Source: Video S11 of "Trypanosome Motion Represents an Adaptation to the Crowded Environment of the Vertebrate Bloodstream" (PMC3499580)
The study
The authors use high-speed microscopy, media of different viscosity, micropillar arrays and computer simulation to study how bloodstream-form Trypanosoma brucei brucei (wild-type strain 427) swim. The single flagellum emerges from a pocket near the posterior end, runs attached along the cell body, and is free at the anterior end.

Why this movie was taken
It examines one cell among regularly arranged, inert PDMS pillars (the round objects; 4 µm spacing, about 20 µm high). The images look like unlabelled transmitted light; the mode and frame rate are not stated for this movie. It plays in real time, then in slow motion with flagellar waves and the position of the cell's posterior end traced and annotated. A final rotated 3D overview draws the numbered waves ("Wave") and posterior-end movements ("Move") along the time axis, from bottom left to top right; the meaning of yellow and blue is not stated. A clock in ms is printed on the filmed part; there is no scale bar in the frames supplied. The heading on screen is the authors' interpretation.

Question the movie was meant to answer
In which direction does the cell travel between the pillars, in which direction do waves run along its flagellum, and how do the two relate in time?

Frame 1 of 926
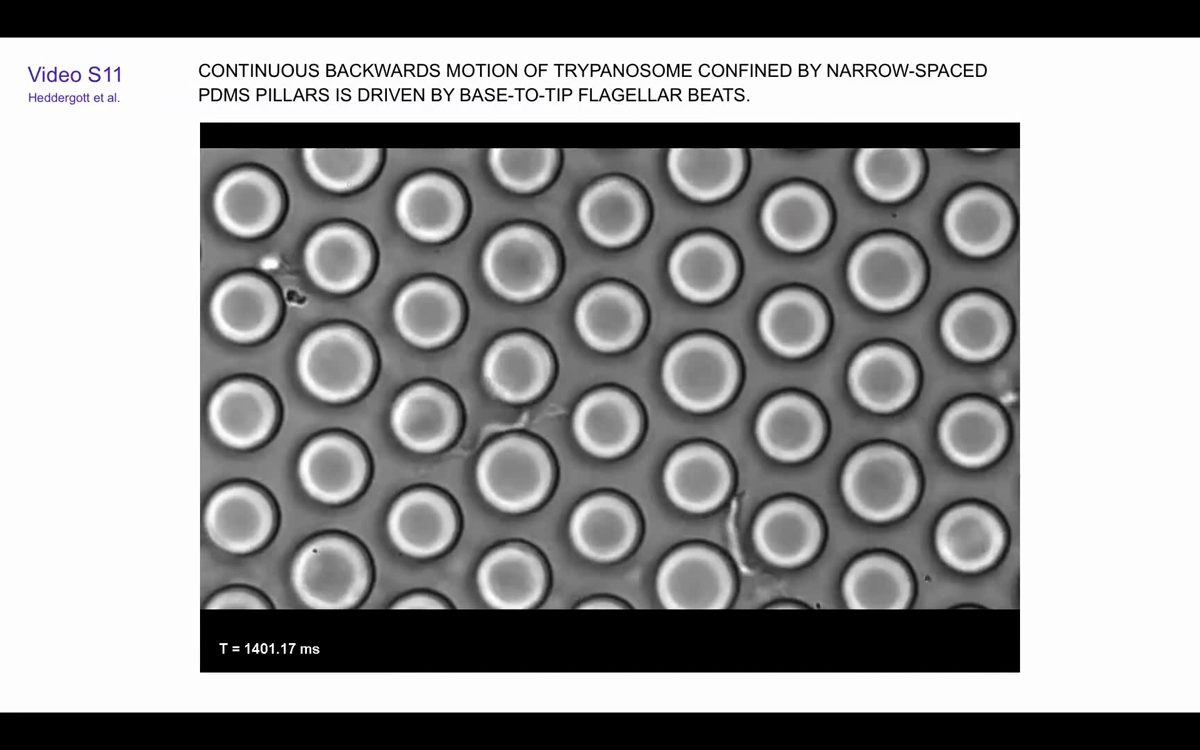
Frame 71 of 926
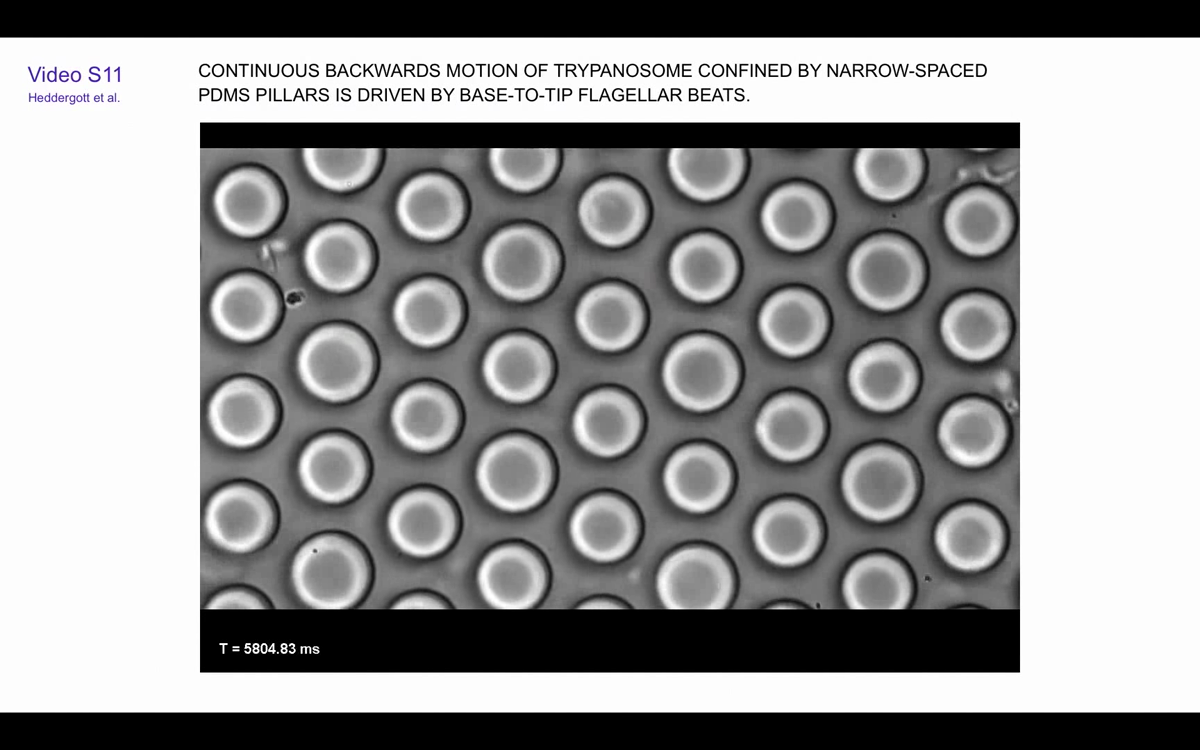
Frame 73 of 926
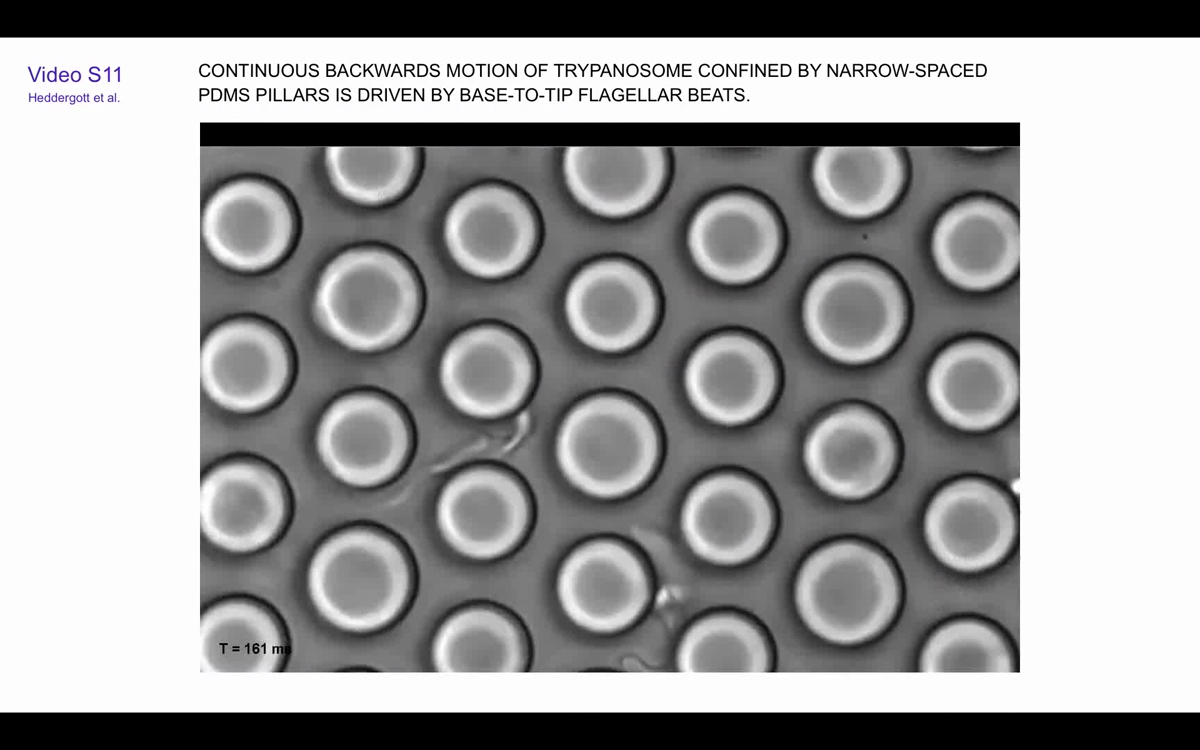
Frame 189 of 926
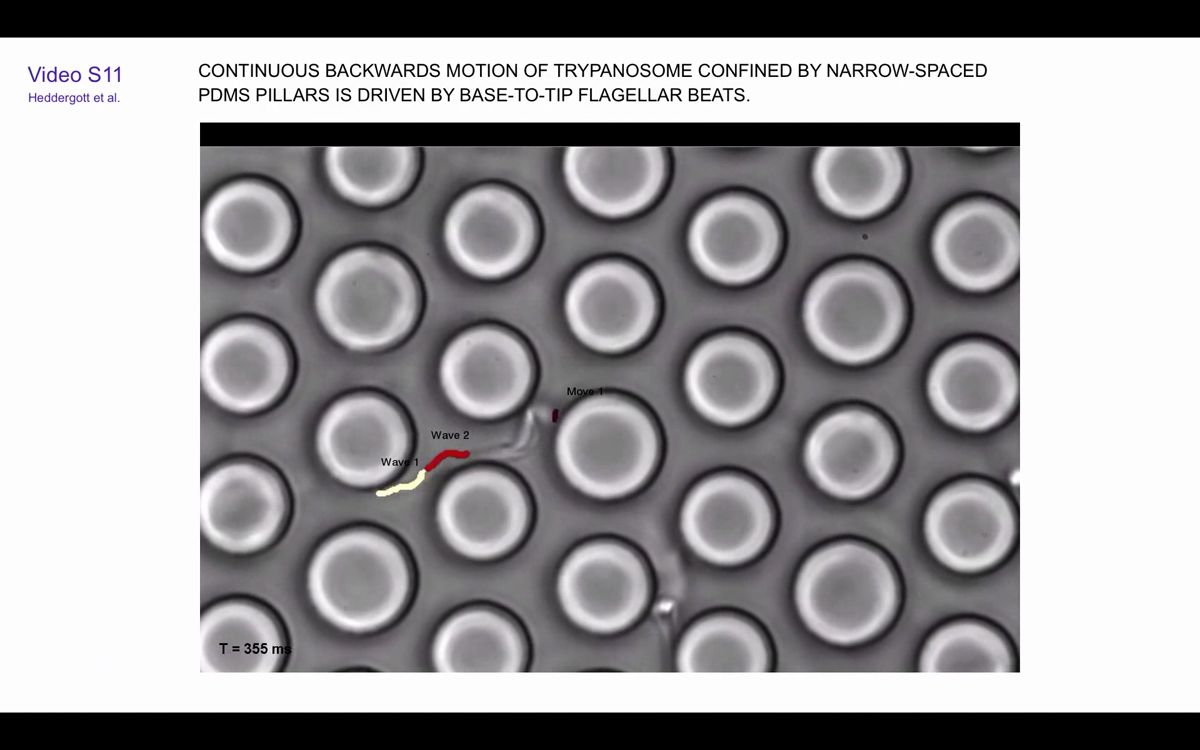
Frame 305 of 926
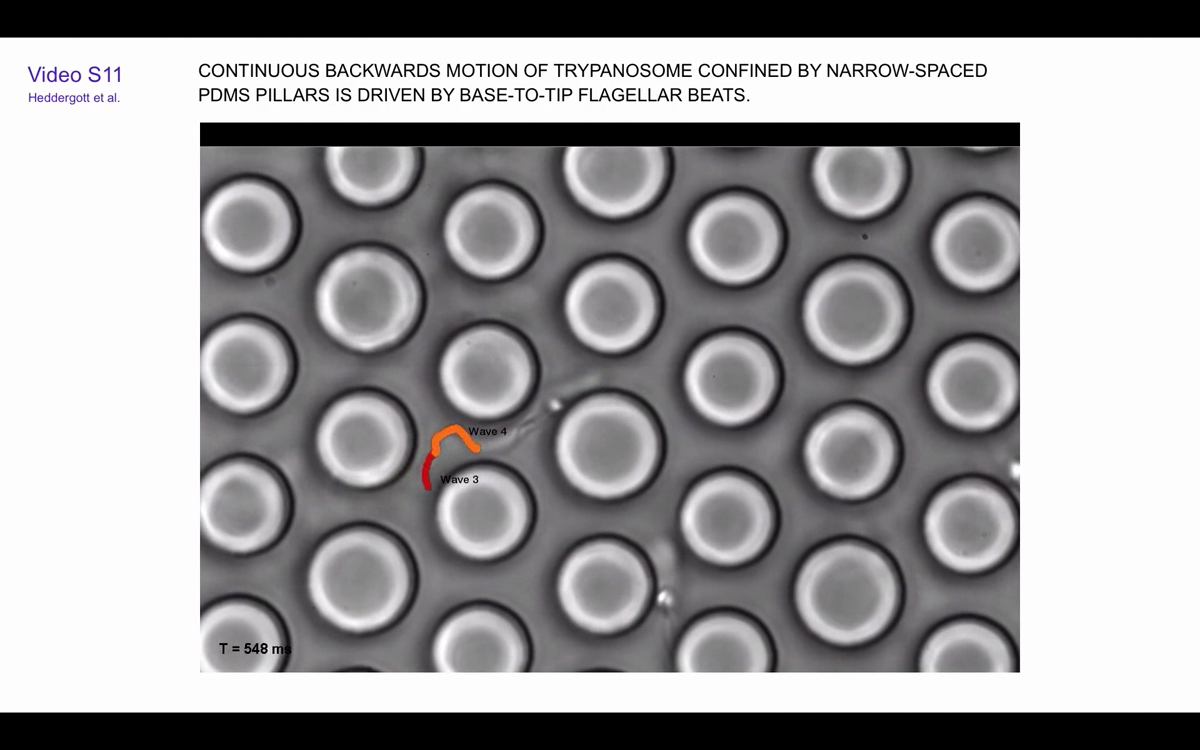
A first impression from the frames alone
The backward-swimming cell runs almost straight along one row direction of the pillar lattice. Frames: the pillars form a hexagonal lattice. From frame 1 through 27 and 53 to 71, the cell's positions lie close to one line, within a few degrees of a close-packed lattice axis, for about five spacings. In slow motion the marked posterior end drifts the same way, although single moves go sideways (Move 6) or around pillar faces (Moves 8-9). Inference: each step is locally deflected, yet contacts with rows on both sides may average out and rectify posterior-first swimming into channelled transport, with no sensing. Notes described steering at single pillars but not this lattice-scale guidance.

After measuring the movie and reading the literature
Backward-swimming parasite follows one row between pillars
One trypanosome swimming tail-first kept to a single corridor between two rows of pillars for about four pillar spacings, and the authors' own legend already says that the surrounding pillars confine it to a straight path.

The tests that would prove lattice guidance cannot be run here: there is no disordered array, no rotated lattice and no set of headings. The movie holds one travelling backward cell.

For that cell (1 of 1) the observation is real. The pillars form an almost perfect hexagonal lattice with axes at 28.4°, 88.5° and 148.5°. Over frames 1-57 the cell travelled 4.3 spacings at a fitted heading of 28.1° (net 26.2°), and its body centre stayed in the middle of one corridor between two rows. Locally it weaves: net over path length is 0.81, and 3 of 28 steps go backwards along the axis.

Some measurements are less tidy. Roughly picked posterior markers in slow motion give 16-21°, or 8-12° off the axis over a short distance. The other moving cell in the field shuttles over about one spacing and lies 6° off an axis. In Video S9C one route follows a different axis of an identically oriented array, 148.4°, and Fig 2A shows a row-following track by eye. In S9A and the S9D inset, fluorescence loops around pillars. Row-following therefore occurs, but it is not obligatory.

The mechanism is inferred. In this geometry any free line four spacings long must lie within about 3° of an axis, and the body, about 1.2 spacings long, bridges more than two pores. Passive channelling of a long, persistent swimmer is the simplest account. The reader's version, contacts on both sides averaging out, is not enough by itself: in a point-swimmer simulation, sliding alone or short persistence gives weak locking, while long persistence with wall alignment gives strong locking. The paper's Fig 3B also shows a directional cell drawing a wavy, straight trail without any pillars, so some straightness may be the swimmer's own. The authors do report that backward motion persists only with mechanical resistance.

The source already states the main point: backward beating makes irregular translocations, but the cell is 'confined to a straight path by the surrounding pillars'. The general effect is also known. Nematodes weave along the diagonals of a post array (PMC2430527), and sporozoite paths in hexagonal pillar arrays depend on spacing (PMC3116815). What remains is a measured angle for one cell. The finding is real, expected and already described.

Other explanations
1. Chance or selection of a good example, about 12%. FOR: with three axes a random heading lies within 2.2° of one 7% of the time; the authors chose a persistent cell. Strict left-right alternation through about ten gates would be 2^-8 if turns were independent, but the body bridges pores, so that figure is not a valid test. AGAINST: the S9C route, and the Fig 2A row by eye.
2. Intrinsic straight swimming, with the pillars only selecting which axis, about 10%. FOR: Fig 3B without pillars; the simulation needs long persistence. AGAINST: the authors report that backward persistence is lost without mechanical resistance. It overlaps with the best explanation.
3. Flow or stage drift, about 2%. AGAINST: static pillars; the second cell does not move in parallel.
4. Mechanosensory steering, about 1%. Nothing requires it; not tested.

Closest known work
PMC3499580 (source, passages and Figs 2, 3, 5 opened): same cell; says the pillars confine it to a straight path. Left over: a number for the alignment with a lattice axis, in one cell.
PMC2430527 (opened), nearest other paper: C. elegans weaves persistently along the diagonals of a square post array, pushing off posts on either side. Same principle; differs in organism, scale, lattice and forward gait.
PMC3116815 (opened): Plasmodium sporozoites in hexagonal PDMS pillar arrays; linear, meandering or circling paths depend on spacing, and physical constraint is argued to be enough for guidance. Gliding, not swimming.
PMC10873462 (opened): simulated active particles in disk lattices; directional locking under an external flow.
PMC5570225 (opened): tissue constraints might define channels guiding persistent trypanosomes; no lattice.
PMC10206458 (opened): Paramecium scattering among pillars; no axis guidance in passages read.
PMC4752354: seen in search only.

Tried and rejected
- Drift: excluded.
- Independent-turn odds (2^-8): dropped, because the body bridges more than two pores.
- Sliding-only averaging as the mechanism: weak in simulation.
- Automatic angle for the Fig 2A track: failed. The colour threshold isolated a 41-px blob, not the long arrowed track, so Fig 2A is judged by eye.
- Swimming polarity in S9C: not resolvable.
- Second cell in S11 as a further example: rejected; it reverses and lies 6° off the axis.

